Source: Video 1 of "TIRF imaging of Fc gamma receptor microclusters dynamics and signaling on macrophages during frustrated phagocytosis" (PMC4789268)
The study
The authors place mouse bone marrow derived macrophages on a glass-supported lipid bilayer that presents IgG antibodies, and film Fcγ receptors and signalling proteins at the contact surface by TIRF microscopy.

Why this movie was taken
It is a control on the bilayer itself, described without any macrophages. The bilayer is made by fusing lipid vesicles (POPC with about 1 mol % Biotin-PE) onto acid-cleaned glass. Here it is labelled with the fluorescent dye Bodipy (5 µg/ml for 5 min), so grey level reports dye in the bilayer. A region is photobleached with light and the same field is then followed (fluorescence recovery after photobleaching, FRAP). Single grey-scale panel, 50 frames; the printed clock runs from 0.0 to 24.5 s, so about 0.5 s per frame. The moment and size of the bleach are not stated, nor whether illumination was TIRF. Scale bar 10 µm.

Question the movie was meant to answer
Is the labelled bilayer mobile, as judged by whether and how fluorescence in the bleached region changes over time?

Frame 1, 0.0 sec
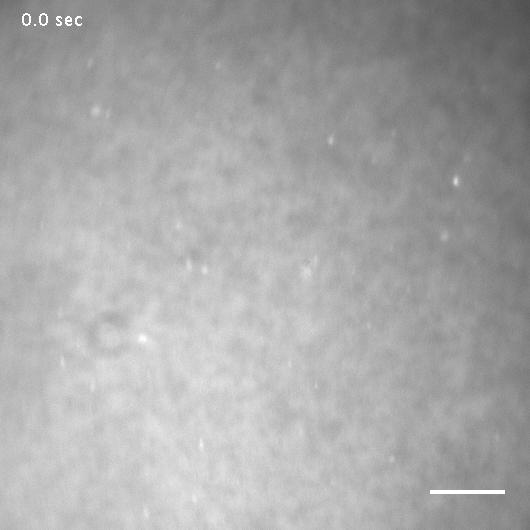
The system is a cell-free membrane: POPC vesicles that have settled on clean glass, ruptured and fused into a bilayer, held just above the glass by a thin film of water. In fluid bilayers of this kind, lipids swap places with their neighbours and diffuse laterally at about 1–2 µm² per second (PMC5214066, PMC5521307). Here Bodipy reports the membrane, and the roughly 1 mol % Biotin-PE is the lipid handle through which ligand can be anchored. Mobility matters because receptors can carry a mobile ligand with them: in T cells, signalling clusters still form on low-mobility bilayers but mostly stay put, whereas on fluid ones they travel inward (PMC3284572). Macrophage Fcγ receptors gathering IgG probably depend on mobility in a similar way. Bleaching destroys dye locally and, if it is irreversible, any refilling must come from unbleached molecules moving in.

At this moment the bilayer appears intact and unbleached: Bodipy covers the whole field with no sharp-edged dark patch, and the broad fall-off toward the upper right is probably uneven illumination rather than less membrane. The scattered bright puncta are probably unfused or adsorbed vesicles, or dye aggregates, carrying more dye per area than the sheet. A faint dark ring a few µm wide is more likely out-of-focus debris than a hole or a bleach mark. A uniform sheet shows coverage; it says nothing yet about mobility.

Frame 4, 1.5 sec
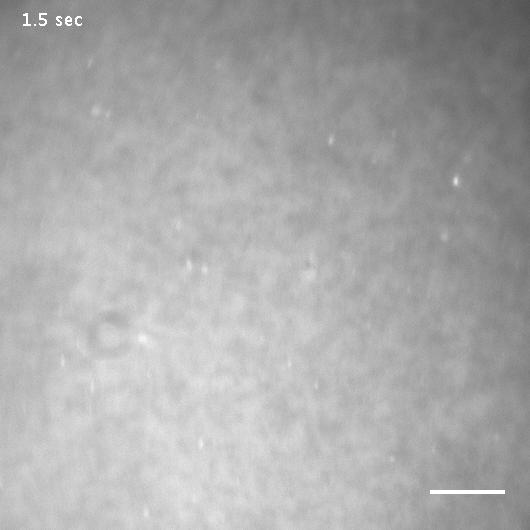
The bilayer has not visibly changed: Bodipy still covers the field at about the same level, and no bleached patch has appeared by 1.5 s. This stretch is therefore effectively a pre-bleach baseline. It also suggests that the imaging light itself destroys little dye over 1.5 s, though so short a window cannot exclude slow bleaching.

A steady sheet does not mean still lipids. If the membrane is fluid, labelled molecules are constantly trading places, but each one that leaves an area is replaced by another, so the average brightness stays flat. A lipid diffusing at 1 µm² per second would typically wander about 2–3 µm in this time. The main bright puncta instead hold their positions, which fits vesicles or aggregates stuck to the glass or the membrane. Their stillness says nothing about the mobility of the lipids around them.

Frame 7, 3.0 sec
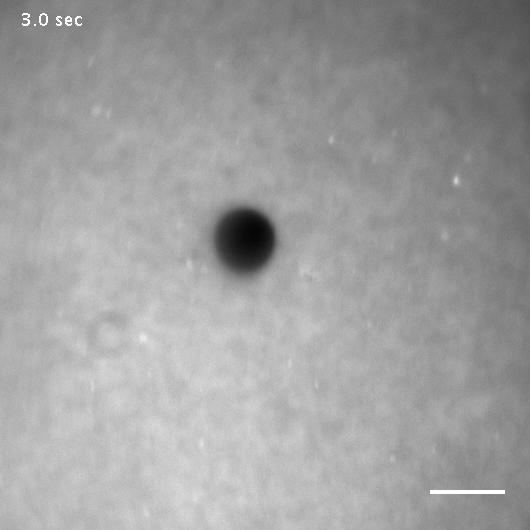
The bilayer has just been bleached: the recording goes completely black at 2.0 and 2.5 s, which probably marks the bleach itself, and when the image returns Bodipy fluorescence has been lost from a round patch about 8.4 µm across. The lipids themselves are probably still there, carrying dye that no longer emits, so this is most likely a hole in the fluorescence, not in the membrane. The patch centre keeps only about 7% of the surrounding brightness, so little signal comes from anything but dye that the light could reach. That does not rule out dye in solution, because rebinding to the membrane could take seconds.

The surrounding sheet stays bright, about 6% dimmer than before, leaving a reservoir of unbleached dye. The rim fades over about 3 µm, more gradually toward the lower left, with a faint shadow reaching a few µm farther. That may include the first exchange of bleached and unbleached molecules, but an uneven bleaching beam or blur would look the same, so mobility is not yet shown. If the dye diffuses at about 1 µm² per second, a patch this size should half-recover in roughly 4 s, filling from the rim inward and darkening the ring around it; an immobile membrane would keep the patch dark.

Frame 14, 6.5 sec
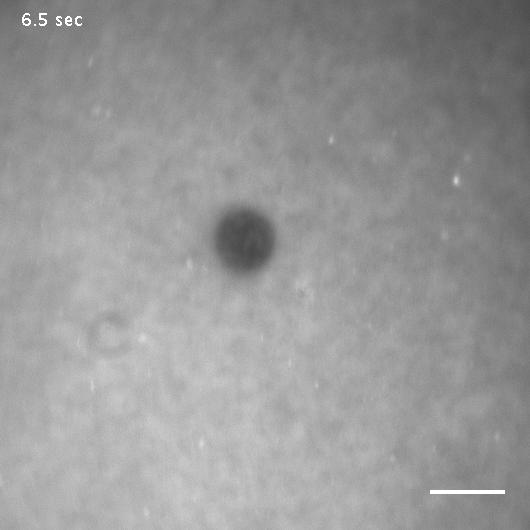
The bleached patch has regained fluorescence, but not in the rim-inward way I predicted. Its centre climbs from about 7% to 49% of the surrounding bilayer, mostly between 3.5 and 5.0 s, then slows. Speed alone would suit a fluid membrane, where lipids diffuse at 1–2 µm² per second (PMC5521307). The shape does not: from 4.0 s the interior is almost even, the edge keeps its original sharpness, and the ring 1–3 µm outside the rim brightens slightly. If all the dye diffused at 1 µm² per second, bleached molecules moving out should have more than doubled the darkening of that ring by now. The softer lower-left rim persists too, so it was probably bleach shape rather than early exchange.

Most of the returning light therefore seems not to have been traded sideways with the neighbouring membrane. Dye rebinding from solution would brighten the patch evenly, and so would Bodipy recovering from a reversible dark state, an artefact documented for GFP (PMC4169462) and only a guess for this dye. A laterally mobile minority could contribute. The sheet outside dims by about 6%, probably from imaging bleaching. Recovery is real but still partial, and does not prove lateral mobility.

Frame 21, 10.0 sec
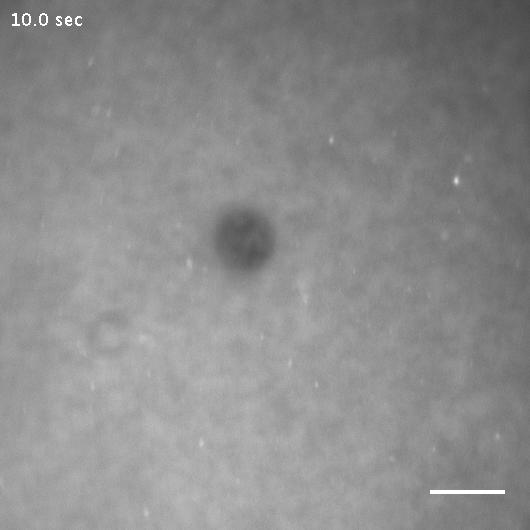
The bilayer keeps recovering, more slowly: the patch centre rises from about 49% to 64% of the surrounding brightness over these 3.5 s, with no sudden step. Meanwhile the surrounding sheet dims by about 8%, probably because imaging light bleaches Bodipy everywhere. That accounts for only part of the fading contrast, since the brightness gap between patch and sheet shrinks by about a third. The patch also brightens in absolute terms while the similarly dim corner of the field dims, which makes display rescaling an unlikely explanation.

The patch still fills evenly and keeps its edge sharpness and about 8.5 µm width. The ring just outside shows no new darkening, so there is no sign of much bleached dye moving out into the neighbouring membrane. That fits a persistent slow or stuck fraction plus a larger one that recovers without lateral trading, through rebinding from solution or dark-state recovery; a minor laterally diffusing part is still possible. Rapid mixing of the whole dye population at 1 µm² per second now looks unlikely, since it should have spread a broad shadow around the patch.

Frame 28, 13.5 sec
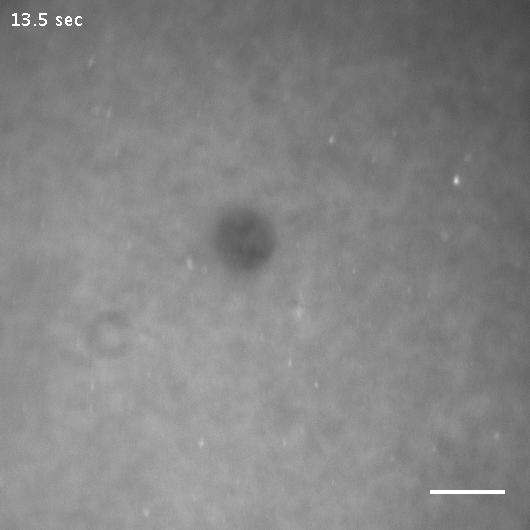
The bilayer's recovery slows further. Inside the bleached patch, Bodipy brightness gains only 2–3% from 10.0 to 13.5 s while the surrounding sheet dims by about 6%, so the patch centre rises from about 64% to 70% of its surroundings. Imaging light should be destroying dye inside the patch too, so holding level implies that loss is being offset. The gap between patch and sheet shrinks by about a fifth, more than equal bleaching everywhere would give. Either exchange continues, or the stuck dye outside is bleaching faster than dye that is being replaced.

The outline survives about 11 s after the bleach, and its blur has grown only slightly, from about 1.2 to 1.3 µm. The dye preserving it therefore probably diffuses at a few hundredths of a µm² per second or less, far below typical fluid lipids. This strengthens the case for a slow or stuck fraction, without showing whether it lies in one leaflet, in adsorbed dye or in unruptured vesicles.

Most puncta stay fixed, but one faint particle beyond the lower-right rim shifts about 2 µm, away from the patch. It is probably a loosely held or drifting vesicle, so its motion does not measure lipid mobility.

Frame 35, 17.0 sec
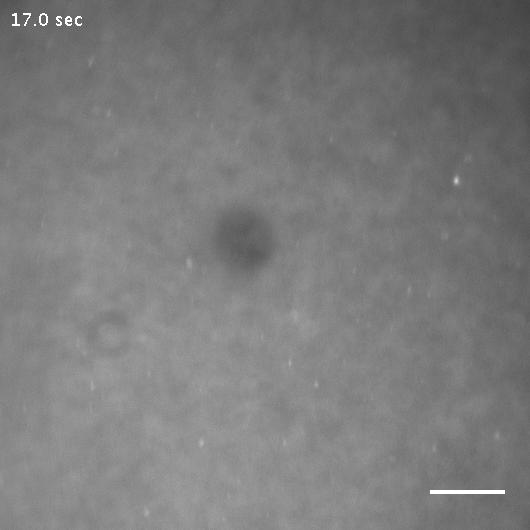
The bilayer continues its slow, partial exchange. Bodipy in the patch holds level while the surrounding sheet dims by about 7%, so the patch centre climbs from about 70% to 75% of its surroundings. A non-bleaching background cannot explain this plateau, because the patch was nearly black just after the bleach. If imaging light bleaches the recovered dye as it does the sheet, some fresh or reactivated dye must be offsetting that loss. The gap between the two shrinks by almost a quarter; continued exchange would do this, and so would selective loss of the unreplaced, stuck dye outside.

The outline softens a little, to a blur of about 1.4 µm, yet the patch is still about 8.5 µm wide and distinctly dark some 14–15 s after bleaching. That weakens further the idea of one freely mixing dye population, and still fits a slow or stuck fraction beside one that is replaced.

One fixed punctum outside the upper-right rim fades gradually over about 3 s to under half its contrast, while a brighter one farther out persists. Bleaching of a small dye load is likely, though detachment or a shift out of focus is possible.

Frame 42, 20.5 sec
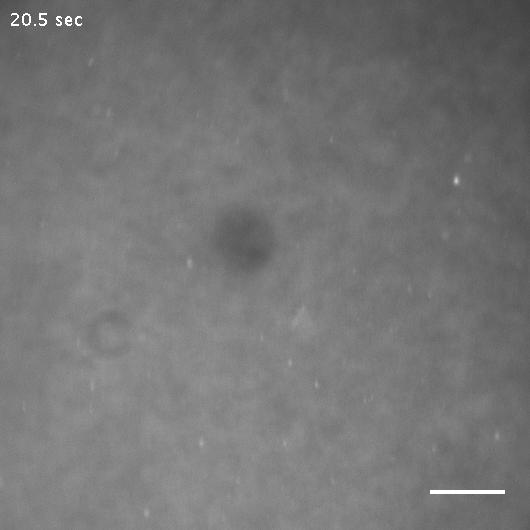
The bilayer stays close to its plateau. Bodipy in the bleached patch falls about 2% while the surrounding sheet dims about 5%, so the patch centre edges up from about 75% to 77% of its surroundings. Any further exchange now only just keeps pace with imaging loss. About 18 s after bleaching the patch is still some 8.5 µm wide. Even at 0.1 µm² per second the rim should by now be 5–6 µm broad, and its blur has grown far less, so the dye holding the outline is slower than that, or stuck. The patch's lower-right part stays darker; the same spot was slightly brighter than its neighbours before the bleach, so more of the slow dye may sit there.

The particle below and to the right of the patch changes repeatedly: it elongates, blurs, sharpens to a bright point near 19.0 s, then becomes a faint wedge, while edging almost 1 µm farther from the patch. It is probably a loosely held vesicle or flexible lipid strand wobbling through focus as it drifts, rather than a vesicle fusing. Its motion says nothing about lateral lipid diffusion.

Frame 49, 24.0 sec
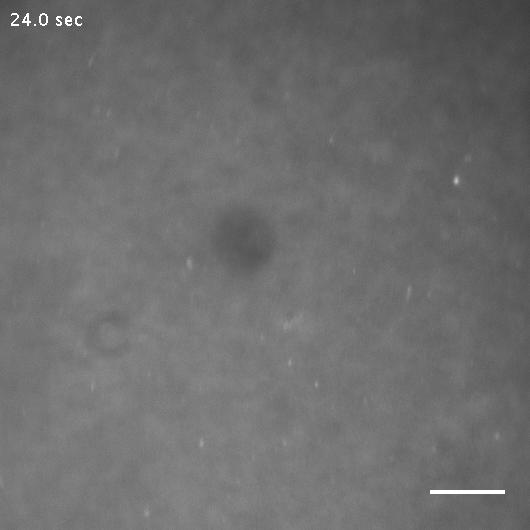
The bilayer stays on its plateau to nearly the end of the recording. Bodipy in the bleached patch now dims by about 4% and the surrounding sheet by about 7%, so the patch centre reaches about 79% of its surroundings. Counted relative to the fading sheet, roughly three quarters of the bleached signal has come back. More than 20 s after bleaching, the patch remains about 8–9 µm wide with a recognisable rim, so something like a quarter of the dye has not been replaced.

The answer is therefore qualified. The extent and speed of recovery resemble published fluid bilayers, with mobile fractions near 80% (PMC5521307), but the even filling, lasting edge and undarkened ring around the patch do not identify lateral diffusion as the main source. Nor does Bodipy test the biotin-anchored IgG that macrophages would meet, which could move differently from the dye.

The particle below and to the right of the patch now looks like two or more faint specks, about 1 µm farther along its path, probably a loose vesicle or lipid strand changing shape or focus. Another speck, right of the patch, becomes more distinct and elongated, perhaps for the same reason.

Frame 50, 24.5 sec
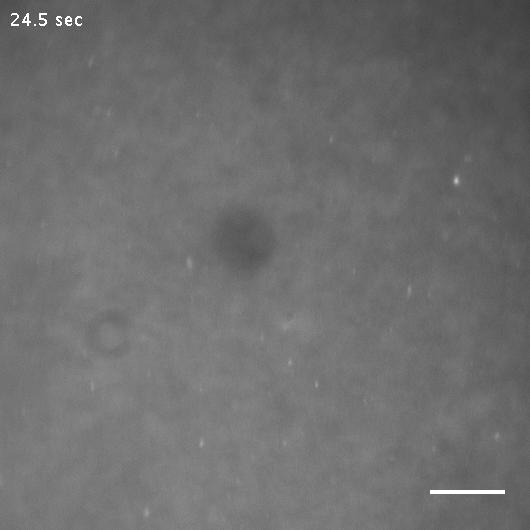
The bilayer shows no resolvable change over this last half-second. Bodipy in the bleached patch stays at about 79% of the surrounding sheet, and the patch keeps its roughly 8–9 µm width and soft rim, so the recording ends on the plateau with recovery incomplete. So short a step cannot reveal further slow exchange.

The speck to the right of the patch is already shorter again, so its elongation in my last note was probably a brief wobble or focus flicker rather than a lasting change. The loose particle below the patch blurs back into a faint smudge. It has travelled about 7 µm away from the patch since the bleach, so it is more likely a loosely held vesicle or strand creeping along the membrane, or on a long tether, than one anchored at a point. The brightest punctum stays fixed.

The movie therefore supports early, partial recovery, but leaves its route open. Following the patch for longer, after washing away any free dye, would help separate slow lateral mixing from a stuck fraction and from dye rebinding.

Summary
A supported bilayer is a two-leaflet lipid sheet on a thin water film. If it is fluid, unbleached dye diffuses into a bleached area and bleached dye diffuses out. At 0.0–1.5 s, Bodipy covered the sheet with no visible change. The recording was black at 2.0 and 2.5 s, probably during the bleach, and at 3.0 s a round patch about 8.4 µm wide had lost its fluorescence, most likely with the lipids still in place. The patch centre rose from about 7% of the surrounding brightness to 49% at 6.5 s, 64% at 10.0 s and 79% at 24.5 s. It filled almost evenly, its edge blur grew only from about 1.2 to 1.5 µm, and the ring around it never darkened further. Meanwhile the sheet dimmed by about a third, probably through imaging bleaching; after about 10 s the patch only held level and then faded slightly, so the late gain is relative and partly reflects loss outside. Most dye was therefore replaced or regained emission, mainly without visible sideways trading, while about a quarter mixed slowly or not at all.

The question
Partly answered. Fluorescence returns: about three quarters of the bleached signal, counted relative to the fading sheet, with half of that rise within about 2–3 s of the first post-bleach image. Read only as a recovery curve, this would give about 1.6 µm² per second, like published fluid bilayers (1–2 µm² per second, mobile fraction near 80%; PMC5214066, PMC5521307). The pattern in space does not agree: one population diffusing that fast should have blurred the edge and more than doubled the shadow just outside the patch, which faded instead. Dye rebinding from solution or reversible dark-state recovery would fit better, with perhaps a minor laterally mobile part. The dye holding the outline moves at a few hundredths of a µm² per second or less. The dye signal is thus mostly renewable, but free lateral mobility is not proved. The mobility of biotin-anchored IgG was not tested.

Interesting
1. The dye filled the patch evenly while the outline persisted and the ring outside brightened slightly. Exchange with solution beside a stuck fraction would do this; the stuck part could be one leaflet or unruptured vesicles, which are known to lower mobility (PMC5521307). The pattern is clear, the cause uncertain. Test: wash out free dye, vary patch size (lateral recovery slows in larger patches; rebinding should not), and quench the outer leaflet.

2. The recovered patch carries the reverse of its earlier mottling: spots slightly brighter before the bleach are the darkest afterwards, and outside the patch the mottling barely changes in 24 s. The slow dye is probably concentrated at fixed micron-sized places, such as adsorbed vesicles or extra lipid. The reversal is clear in this one patch; its meaning is a guess. Test: repeat in several patches, and image the same area by atomic force microscopy.

3. A loose particle below and to the right of the patch repeatedly changed shape while creeping about 7 µm away from it after the bleach. It may be a weakly held vesicle or lipid strand, which could present ligand unevenly to macrophages. The drift is clear, the identity is not. Test: faster imaging with labelled IgG, and flow.

